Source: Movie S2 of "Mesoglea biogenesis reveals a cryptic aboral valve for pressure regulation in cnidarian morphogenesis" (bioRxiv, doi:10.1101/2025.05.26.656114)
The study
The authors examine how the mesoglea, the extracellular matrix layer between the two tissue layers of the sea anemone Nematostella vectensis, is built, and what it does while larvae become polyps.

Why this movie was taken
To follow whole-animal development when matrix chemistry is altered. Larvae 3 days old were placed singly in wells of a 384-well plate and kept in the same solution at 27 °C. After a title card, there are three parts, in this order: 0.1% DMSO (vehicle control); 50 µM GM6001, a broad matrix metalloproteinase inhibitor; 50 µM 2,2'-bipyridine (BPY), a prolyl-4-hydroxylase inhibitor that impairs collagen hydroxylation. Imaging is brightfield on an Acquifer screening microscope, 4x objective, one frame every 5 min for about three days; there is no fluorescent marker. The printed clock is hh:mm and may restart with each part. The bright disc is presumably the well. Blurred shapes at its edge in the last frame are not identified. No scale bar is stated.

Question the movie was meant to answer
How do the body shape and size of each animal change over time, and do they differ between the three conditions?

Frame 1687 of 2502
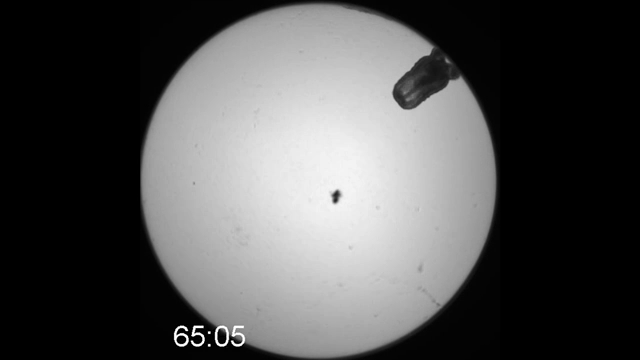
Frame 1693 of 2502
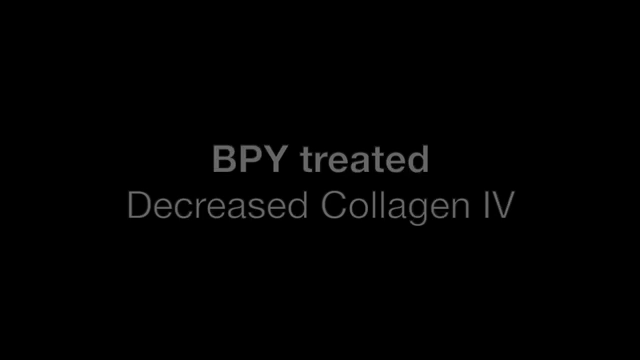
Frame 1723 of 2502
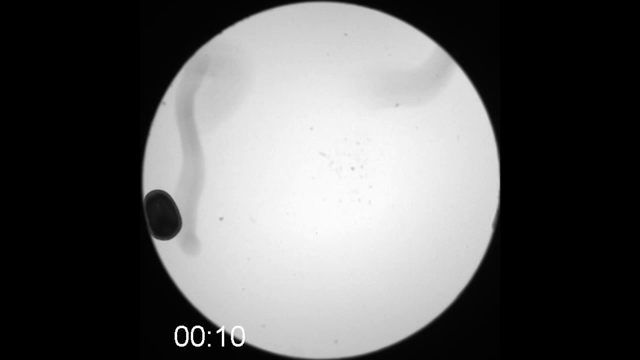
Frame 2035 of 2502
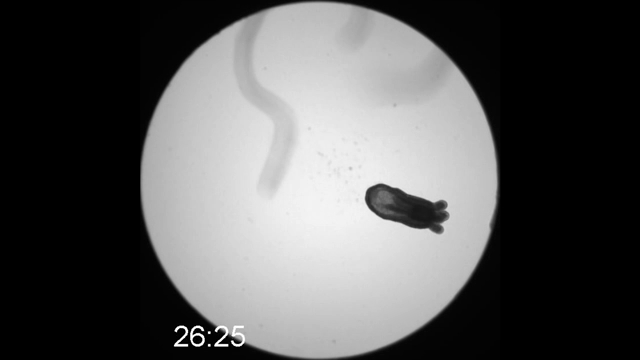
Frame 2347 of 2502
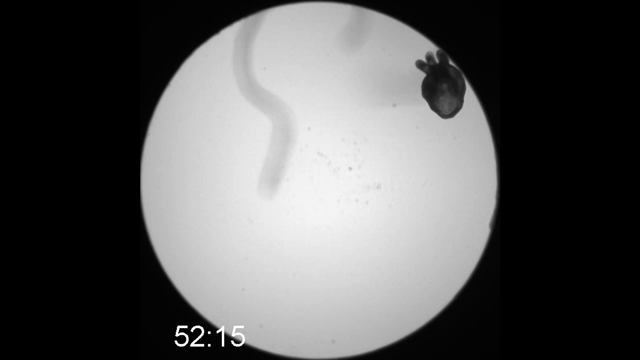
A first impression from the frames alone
Abrupt, lasting loss of body volume in the BPY polyp, before any rounding. Seen: between 25:10 and 25:35 the column shortens by about a fifth without widening, and its wall turns darker and wavy. Length partly recovers by 29:20, but the outline-based volume stays about a quarter below its earlier level. Inference: posture reverses and volume does not, so cavity fluid probably escaped in one event rather than by slow failure to grow. A mesoglea short of new collagen might yield or tear at a threshold. An ordinary expulsion through the mouth that is never refilled would also fit. The lack of refilling is as unexplained as the loss.

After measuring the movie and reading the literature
Treated polyp abruptly leaks from its tail end
One sea anemone polyp grown with a collagen-hydroxylation inhibitor lost about a quarter of its body volume within 25 minutes as specks appeared outside its tail end, which fits the abrupt aboral leakage that the source paper already reports.

What could not be tested comes first: there is no dye or side view, and the matrix of this animal was not measured. Route and cause are therefore inferred, and the case rests on one BPY animal and one event.

A sea anemone polyp is a water-filled tube whose shape depends on holding that water. The first reader saw this BPY-treated polyp lose volume suddenly before it rounded. That is correct. Within one decoded interval of about 25 min (frames 2021 to 2026) the column shortened from 108 to 88 px without widening, and outline-based volume fell 25%, or 23% by window means. Length partly recovered. Volume did not, and stayed at about 51,000-60,000 px3 for the remaining 40 h. Five of five earlier shortenings of at least 8% changed volume by no more than 9%, and none showed a comparable loss, so contraction does not explain the step.

In the same interval new specks appear just beyond the aboral tip and persist. The same test gives nothing in five control regions, in the preceding window, or at the oral end and one flank. Against this, a wider scan finds specks arriving at other times too. The specks support an aboral exit but do not prove it, and clear fluid leaving by the mouth would be invisible.

Movie S3 shows aboral debris clouds in two of two animals. The control shrinks as its cloud appears and does not refill within the clip, so unrefilled leakage is not peculiar to BPY. The BPY animal shows a cloud but my measurement found no clean volume step. In Movie S2 the DMSO animal shows no such step. The GM6001 animal is no clean negative: its volume falls slowly while it touches the edge, and strands lie near its aboral end.

The source paper reports abrupt aboral leakage and rapid volume loss in BPY animals, marks its onset in Fig. 3A and scores it in Fig. 3B. The published version, PMC13089338, repeats it. The authors propose a pressure-sensitive aboral valve that leaks early when mesoglea is weakened. This movie fits that proposal without testing it. The supplementary figure plotting body length (S4A) could not be displayed.

What is left is small: in this one animal, size dropped in a step and later rounding went on at nearly constant volume, where the paper describes a progressive fall in both. Most of that late part touches the well edge. It is a lead for single-animal traces. The event is real and already reported, so interest is low.

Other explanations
(1) Expulsion through the mouth: 0 new pixels at the oral end, but clear fluid would be invisible. About 0.1. (2) Contraction or tilt: 5 of 5 earlier shortenings of at least 8% kept volume within 0.97-1.09; no recovery of volume. Under 0.02. (3) Focus, illumination or splice artefact: old fixed debris unchanged, image sharp. Under 0.01. (4) Tear elsewhere in the wall: 0 new pixels in the one side region tested; clear fluid unseen. About 0.04. (5) The specks are unrelated debris or mucus coinciding with the loss: the timing matches to one decoded interval, but other specks arrive at other times and the GM6001 animal also sheds strands. About 0.1 for the specks; it would not remove the volume step.

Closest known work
PMC13089338 (Sci Adv 2026, opened in passages), the published source paper. Same: abrupt aboral leakage with rapid volume loss in BPY animals, and later leakage in controls. It adds that solid food leaves only by the mouth and cites earlier reports of non-oral openings. Left over: only a single-animal time trace, with the step size and absence of recovery. Not opened (abstract in search only): PMC12549020, mesoglea composition; PMC5322752, pressure-driven acontia ejection, a different process.

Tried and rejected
Three early segmentation runs kept few frames because of an undefined brightness scale at timestamp pixels; discarded. First Movie S3 volume pass measured a static object; discarded. In the second control frames about 257-293 jump to a wrong position and the BPY trace is too noisy. The whole-part speck scan returned 0 in all 150 GM6001 windows although strands are visible there, so its GM6001 result is invalid and not used as a negative. A repeat scan giving distances for the BPY specks failed with an error. Specks seen at first near the aboral tip predate the leak. GM6001 strands near the aboral end and slow volume loss were noted; the paper says no leakage there, but edge contact prevents a judgement.

